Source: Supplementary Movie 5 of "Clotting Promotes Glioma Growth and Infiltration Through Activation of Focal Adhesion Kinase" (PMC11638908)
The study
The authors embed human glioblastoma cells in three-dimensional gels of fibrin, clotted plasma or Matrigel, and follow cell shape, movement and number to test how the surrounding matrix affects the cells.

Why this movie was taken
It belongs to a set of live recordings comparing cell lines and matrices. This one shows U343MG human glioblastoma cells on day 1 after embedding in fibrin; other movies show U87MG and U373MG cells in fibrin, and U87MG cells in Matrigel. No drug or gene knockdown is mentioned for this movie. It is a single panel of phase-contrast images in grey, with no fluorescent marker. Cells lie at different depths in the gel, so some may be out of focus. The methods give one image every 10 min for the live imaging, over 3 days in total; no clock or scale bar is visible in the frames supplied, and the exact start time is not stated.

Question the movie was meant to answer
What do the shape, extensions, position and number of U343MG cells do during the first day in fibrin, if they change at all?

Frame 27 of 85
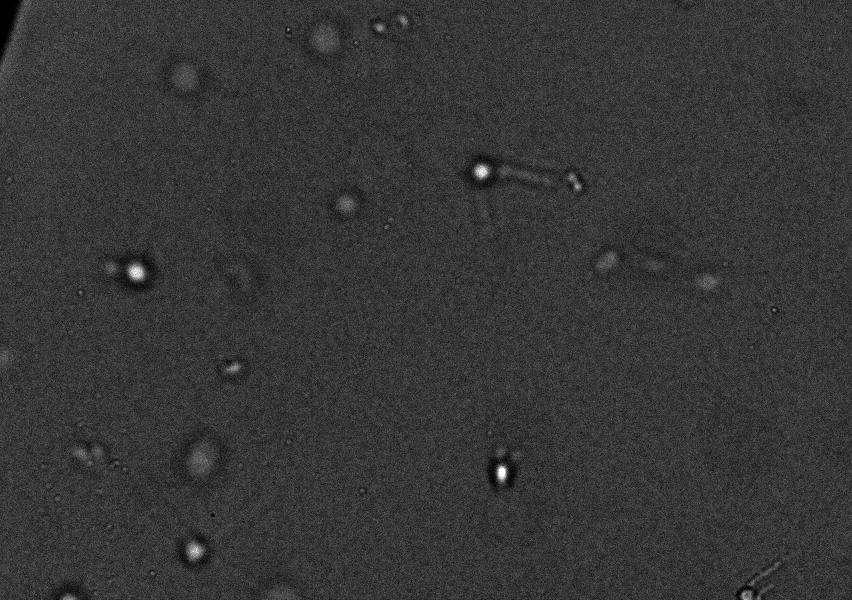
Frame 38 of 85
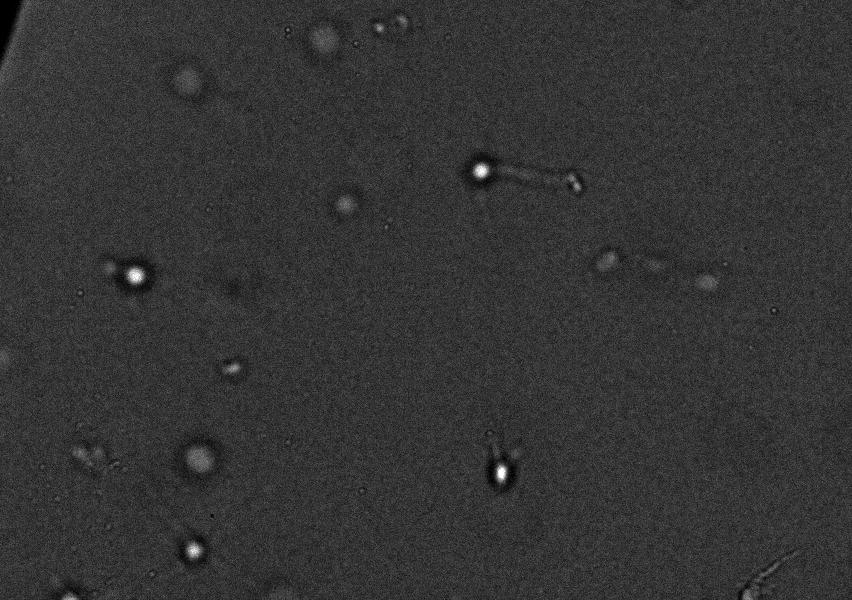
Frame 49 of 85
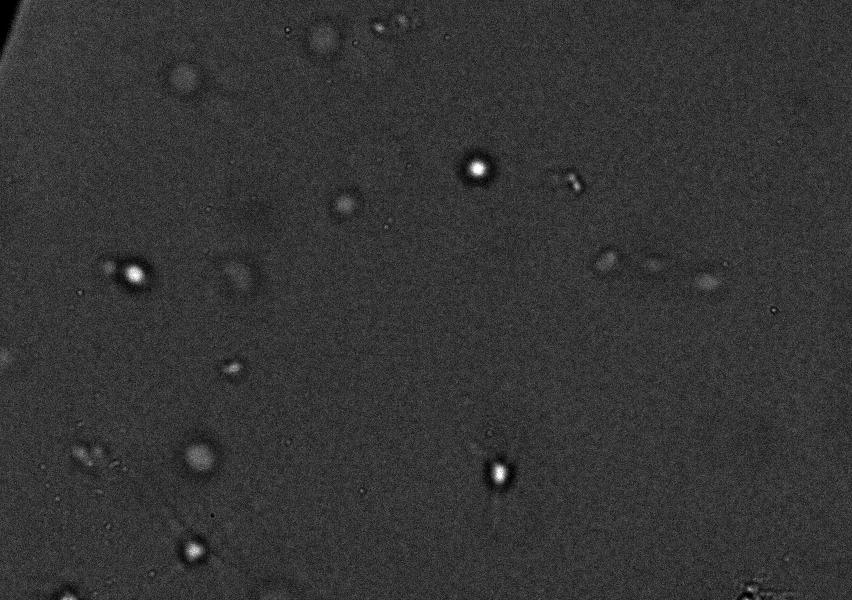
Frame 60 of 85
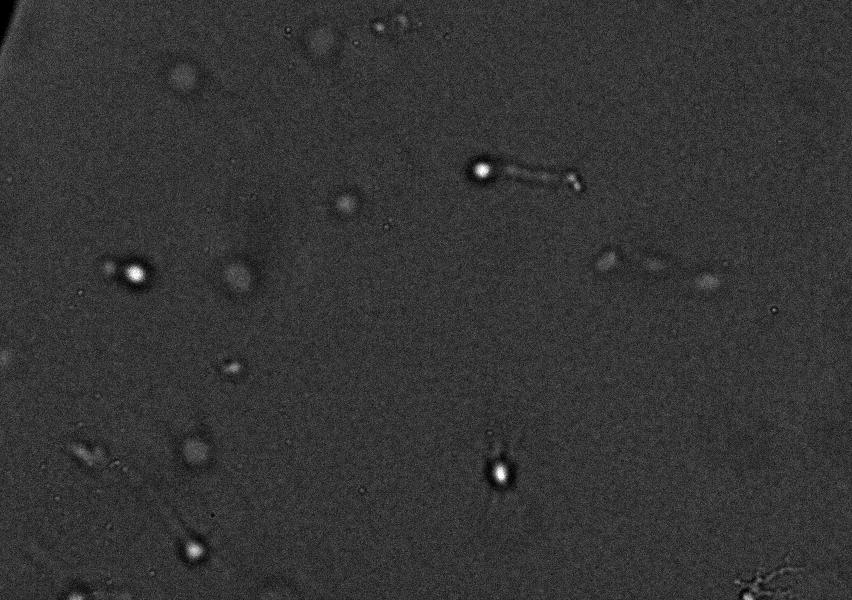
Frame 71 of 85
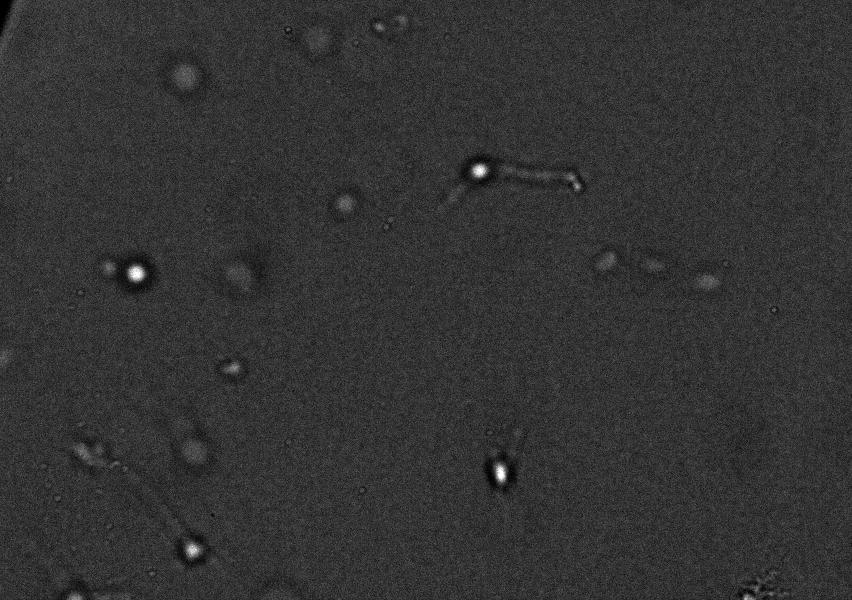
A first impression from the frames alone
An arm lost at the cell body is rebuilt along nearly the same path after a short round phase and a brief body elongation. Seen: the arm becomes patchy (44-46). By 49 the body is smooth and round, with only a fragment left beside the two-lobed object. At 51-53 the body is distinctly elongated while the arm reappears on nearly the same line, and by 56-58 the body is compact with a thicker, clearly edged arm. Inference: the route was remembered, through aligned fibrin, an opened channel, or a thin residual tether joining body and fragment below detection. A less obvious option is a transient mitosis-like rounding. Mitotic cells are known to keep retraction fibres and respread along them, but no daughters are seen here, so this would need an aborted or out-of-plane division. The background predicts extensions, not path memory.

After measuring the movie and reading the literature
Probable cell division, then one arm regrows
In one glioblastoma cell in a fibrin clot, two arms faded, the cell rounded and briefly became two-lobed as if dividing, and within a few frames one of the two arms was back on its old line while the other was not.

What could not be tested comes first. The movie has no nuclear or membrane label and one focal plane, so division, its outcome and the cause of any route reuse are inferred. The claim rests on one cell and one event, in which 1 of 2 arms was rebuilt; the full sequence was found in 0 of 4 other movies, by an incomplete search.

The event is real. One U343MG cell carries an arm running right to a small two-lobed object and an arm running down. Over frames 40-49 both fade while the body swells (about 150 to 182 px) and rounds. At frame 50, not among the first reader's stills, it is a dumbbell, 33 x 9 px, with a blob below. It is compact again by 56-60. By frame 52 the right arm is back on its old line: mean angle about 7 deg before, 8 deg after. The downward arm is not rebuilt; a blob sits at its old base at 50-51, and a new arm later appears near 135 deg.

Mitosis is the best reading, about 65%. An in-focus U373MG cell in Movie S4 is plainly two daughters at 24-26 and one outline by 28, so lack of visible daughters is not decisive. The lower U343MG cell also withdraws its arms, rounds and becomes lobed, but the movie ends there. Against mitosis, none of the three elongation events in this movie gives separated daughters, the left cell's elongation reverses, the body is not smaller afterwards, and U343MG numbers in fibrin stay near 1x. One U87MG cell in S2 rounds without dividing and sends out an arm on the same side.

'Path memory' is not established. With two arms, at least one would match within 10 deg by chance about 11% of the time. A remnant beside the debris is visible by eye at 47-49 but only marginal in measurement, and the gap is about 2.5 SD above noise in its middle and at background in its far third. Faster regrowth is suggestive only.

The paper reports outgrowth and retraction of extensions; the passages and figures opened show neither division morphology nor route reuse. Respreading along retraction fibres is known (PMC7614879), as is withdrawal before division in 3D collagen (PMC4872764). Fibroblast division in fibrin with protrusions attached is cited (original not opened). What remains new is one example in this cell line and matrix.

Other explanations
1. Non-mitotic rounding or blebbing, then respreading (about 25%). For: one U87MG cell in S2 does this; the left U343MG cell's reversible elongation; no daughters separate. Against: swelling and a clear two-peaked dumbbell at frame 50.
2. Arm only left focus, no retraction (about 8%). For: single plane, no z-stack. Against: debris stays sharp, both arms fade together, the body changes shape. A tilt of this cell alone is not excluded.
3. Drift, splice or display artefact (about 2%): checks speak against it.
Separate question, path memory as a rule: not supported; 1 of 2 arms in 1 cell. A given arm would fall within 10 deg of its old line about 6% of the time by chance (calculated as 20/360), so about 11% for at least one of two arms: chance is not excluded. Residual tether, channel, aligned fibres and attraction to the debris cannot be separated.

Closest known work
Nearest opened: PMC7614879 (passages). Retraction fibres give mitotic cells a memory of interphase shape and guide daughter respreading. Same: rounding, then respreading to the old place. Differs: mainly MCF10A on 2D substrates.
PMC4872764 (opened, passages): in 3D collagen, over 95% of dividing HT1080 and over 99% of MDA-MB-231 cells withdraw protrusions before division; protrusions make microchannels. Same: withdrawal before division in 3D. Differs: collagen; regrowth of a lost arm not described in the passages read.
PMC7887597 (opened, passages): pushing forces in mitotic elongation in collagen; background only.
Lesman et al. 2014, J Cell Biol (PMC4003238 in a reference list; NOT opened): per the citing papers, 3T3 cells dividing in fibrin keep long thin protrusions attached. Probably the closest in matrix.
Left as new: one example in one U343MG cell in fibrin, where an arm faded below detection and 1 of 2 arms came back on its old line.

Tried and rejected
Drift and splice checks: no explanation there. First centroid segmentation used wrong coordinates and returned nothing; redone in a check. Round-to-elongated detector: 3 hits in the main movie, 3 in S4, 8 in S1, 3 in S6, 17 in S2; many hits outside the main movie were migration, shape change or touching pairs. Left cell cannot test arm reuse (no visible arms); lower cell cannot (movie ends at its lobed stage). A general path-memory claim was dropped: the second arm was not rebuilt and chance is not excluded. The faster-regrowth claim was weakened: the first arm's far third stayed dim. PMC4003245 was tried for the Lesman paper and was not available.

